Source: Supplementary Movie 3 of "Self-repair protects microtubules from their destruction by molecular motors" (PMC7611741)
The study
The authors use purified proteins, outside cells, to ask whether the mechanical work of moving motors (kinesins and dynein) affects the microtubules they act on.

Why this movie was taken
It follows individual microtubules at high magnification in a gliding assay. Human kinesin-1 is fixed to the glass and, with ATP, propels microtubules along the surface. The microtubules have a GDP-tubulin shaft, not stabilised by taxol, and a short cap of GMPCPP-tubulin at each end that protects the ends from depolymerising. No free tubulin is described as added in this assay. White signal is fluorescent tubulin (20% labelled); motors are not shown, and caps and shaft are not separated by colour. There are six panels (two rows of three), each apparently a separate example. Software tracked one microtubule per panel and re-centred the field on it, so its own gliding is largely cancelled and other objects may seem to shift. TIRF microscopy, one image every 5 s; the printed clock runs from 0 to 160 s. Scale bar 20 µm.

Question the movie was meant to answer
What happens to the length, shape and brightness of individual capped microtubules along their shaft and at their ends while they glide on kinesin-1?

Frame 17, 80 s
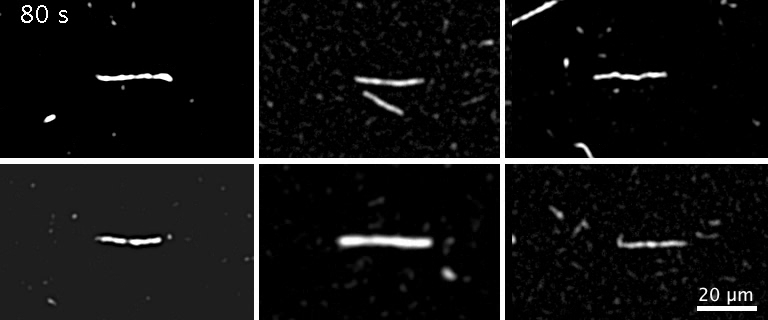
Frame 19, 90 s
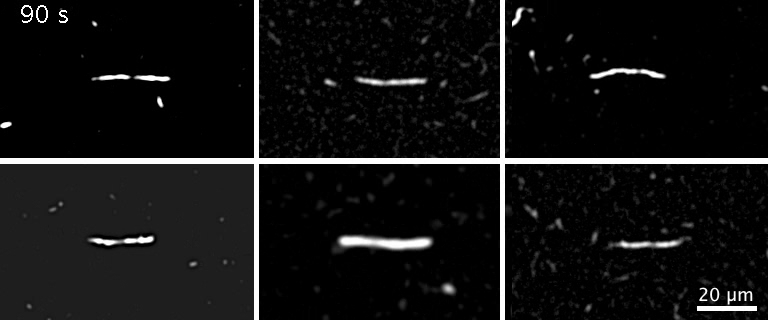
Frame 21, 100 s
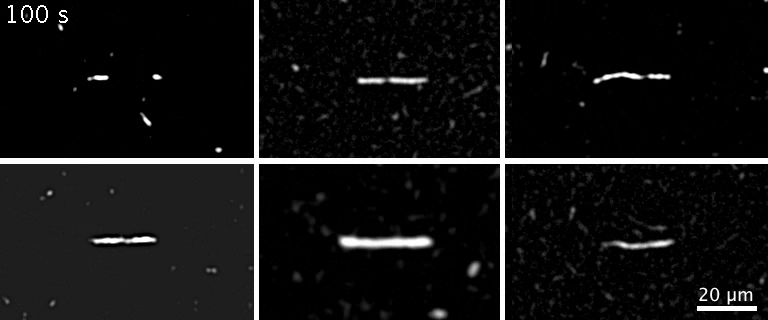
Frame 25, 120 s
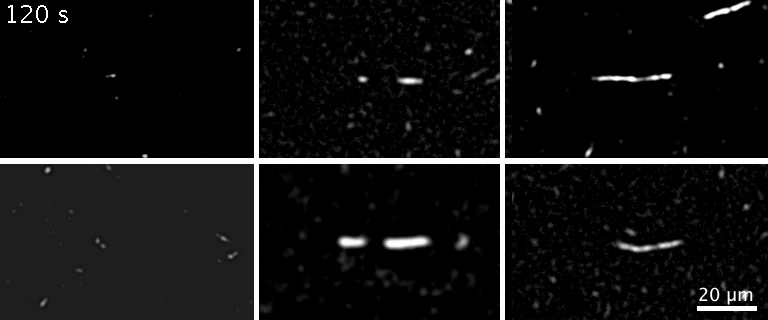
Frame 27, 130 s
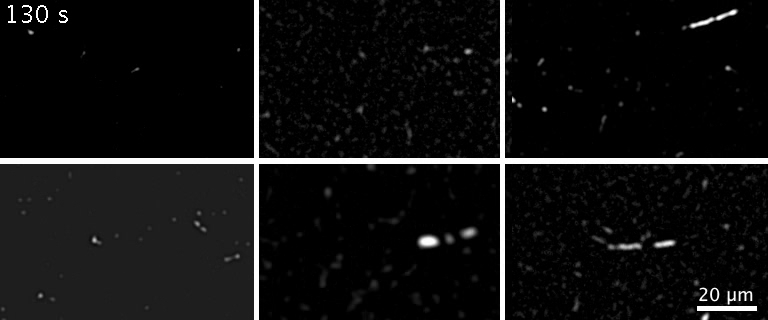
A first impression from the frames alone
Both new ends retreat at about 1 µm/s or more, with similar losses on the two sides. In the upper-left, each side of the break loses about 6-7 µm in at most 5 s. The upper-right opens a 9 µm gap in one interval and then loses a 12 µm piece in the next. The lower-middle ends retreat about 4-5 µm per frame on both sides. This is faster than commonly reported GDP-microtubule shrinkage with purified tubulin, and plus and minus ends often differ. Damage spread along the shaft, several breaks, pulling by motors on peeling protofilaments or detachment could explain it. The lower-middle panel looks more magnified, so its scale is uncertain.

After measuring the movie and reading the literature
Broken microtubules shrink fast; movie scale doubtful
When gliding microtubules snap, both new ends do shrink back by similar amounts, but the figure of 1 micrometre per second or more rests on a scale bar that disagrees twofold with the paper's own figure, and with the figure's scale the speeds look ordinary, though no break without working motors was available for comparison.

The decisive control is missing: nothing I opened shows a shaft break on inactive motors, or without motors. Whether motors change shrinkage speed is therefore untested here.

What is seen. In 6 of 6 panels the shaft breaks and both sides shorten. In the 5 panels that could be measured, left/right losses in the first interval are 19/24, 21/17, 17/13, 21/19 and 10/10 pixels, similar within the error of a few pixels. In 4 of 6 the break opens at a place that was already dim. Fig 4A draws gliding on kinesin-1 with the minus end leading, so the left piece's new end should be a minus end; gliding direction was usable in only 3 of the 5.

The speed does not hold as stated. By the movie bar the ends lose 0.67-1.6 µm/s, 7 of 10 at 1 µm/s or more. But in Fig 1E the same microtubules are half as long: 12.1 against 25.3 µm and about 11.0 against 21.7 µm, 2 of 2 compared. The figure's scale lies within about 10% of the pixel expected from the stated optics. With it, 10 of 10 ends give 0.32-0.77 µm/s. These are lower bounds, and for two panels absent from Fig 1E the scale is inferred.

Such speeds are ordinary for bovine tubulin, 380 nm/s at 1 mM and 1200 nm/s at 20 mM magnesium; this buffer has 5 mM, no free tubulin, at 37 C. One uncapped end without ATP, where dynein does not walk, retreats at 0.19-0.78 µm/s (Fig 3E). In Movie 5, with Klp2, a broken end retreats at 0.56-0.78 and an uncapped end at 0.89 µm/s on average.

Evidence against my reading: by its own bar Movie 7, one microtubule with walking dynein, reaches 1.7-2.4 µm/s, and one end in Movie 4 about 1.5 µm/s. The ends there are not equal either. The legend repeats the 20 µm bar. Gliding speed failed as an independent ruler. In the upper-right panel two pieces vanish with their caps in one interval, about 1 µm/s even when rescaled, or detachment.

The paper pictures two-ended disassembly (Figs 1E, 3C) without speeds. I put ordinary shrinkage with a wrong movie bar at 70%, motor-aided shrinkage at 15%. What remains new is slight: similar losses at paired ends in five breaks. A calibration slide, faster frames and laser cuts with and without ATP would decide.

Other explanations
1. Walking motors speed up shrinkage, about 15%. For: Movie 7 (1 microtubule, dynein) up to 2.4 µm/s; Movie 4 lower-left end about 1.5 µm/s (84 px in 15 s, 37 px = 10 µm). Against: other Movie 4 ends at about 0.2-0.4 µm/s with the same motors present; Movie 5 with Klp2: broken end 0.78, 0.56, 0.60 after a pause of about 15 s, uncapped end mean 0.89 µm/s, close to the no-ATP end of Fig 3E. Gliding is not required, but motor work is not excluded.
2. Movie bar correct, speeds truly 0.67-1.6 µm/s without motor help, about 8%. Against: Fig 1E and camera pixel. For: legend text; 1200 nm/s exists at 20 mM Mg2+, above the 5 mM used here.
3. Several breaks or detachment as main cause, about 5%. Against: gaps open at one dim site in 4 of 6 panels. Possible for UR frames 26-27.
4. Threshold, saturation or tracker jumps, about 2% as main cause: a few px against gaps of 27-44 px in UL, UR and LL edges; LM frame 27-28 shifts are tracker motion and were removed by aligning outer ends.

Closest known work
PMC9799970 (opened, passages read) is nearest: bovine microtubules disassemble at 380 nm/s in 1 mM and 1200 nm/s in 20 mM Mg2+. Same: bovine tubulin and speed range. Different: no gliding, no shaft breaks; plus against minus ends not compared in the passages read. PMC7611741 (source, opened): two-ended disassembly pictured (Figs 1E, 3C) without speeds. PMC13159159 (opened by keyword): kinesin-driven buckling damage; no shrinkage speed in returned passages. PMC13345139 (abstract only): KIF5C lattice damage and breakage. Left as new: only the pairwise similarity of loss at both new ends, in 5 breaks.

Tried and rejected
Gliding speed as a ruler: too few usable matches (UL 2, UM 7, UR 5, LR 4, LL and LM 0), medians 9-12 px per 5 s = 0.6-0.8 µm/s by the movie bar or 0.3-0.4 by the figure scale, against 480 +/- 70 nm/s stated: undecided. Cross-correlation differed between panels (-22 to +3 px) and was dropped. LR left loss dropped as a segmentation error. Equal speeds at the two ends do not hold everywhere: Movie 4 lower-left about 1.5 against 0.8 µm/s, Movie 7 faster on the seed side. A claim in my first version that such speeds need no motor help is narrowed to 'gliding is not needed'. Movie 7 repeats each late image five times; unique frames used. Five literature searches found no measurement of both new ends on active kinesin.

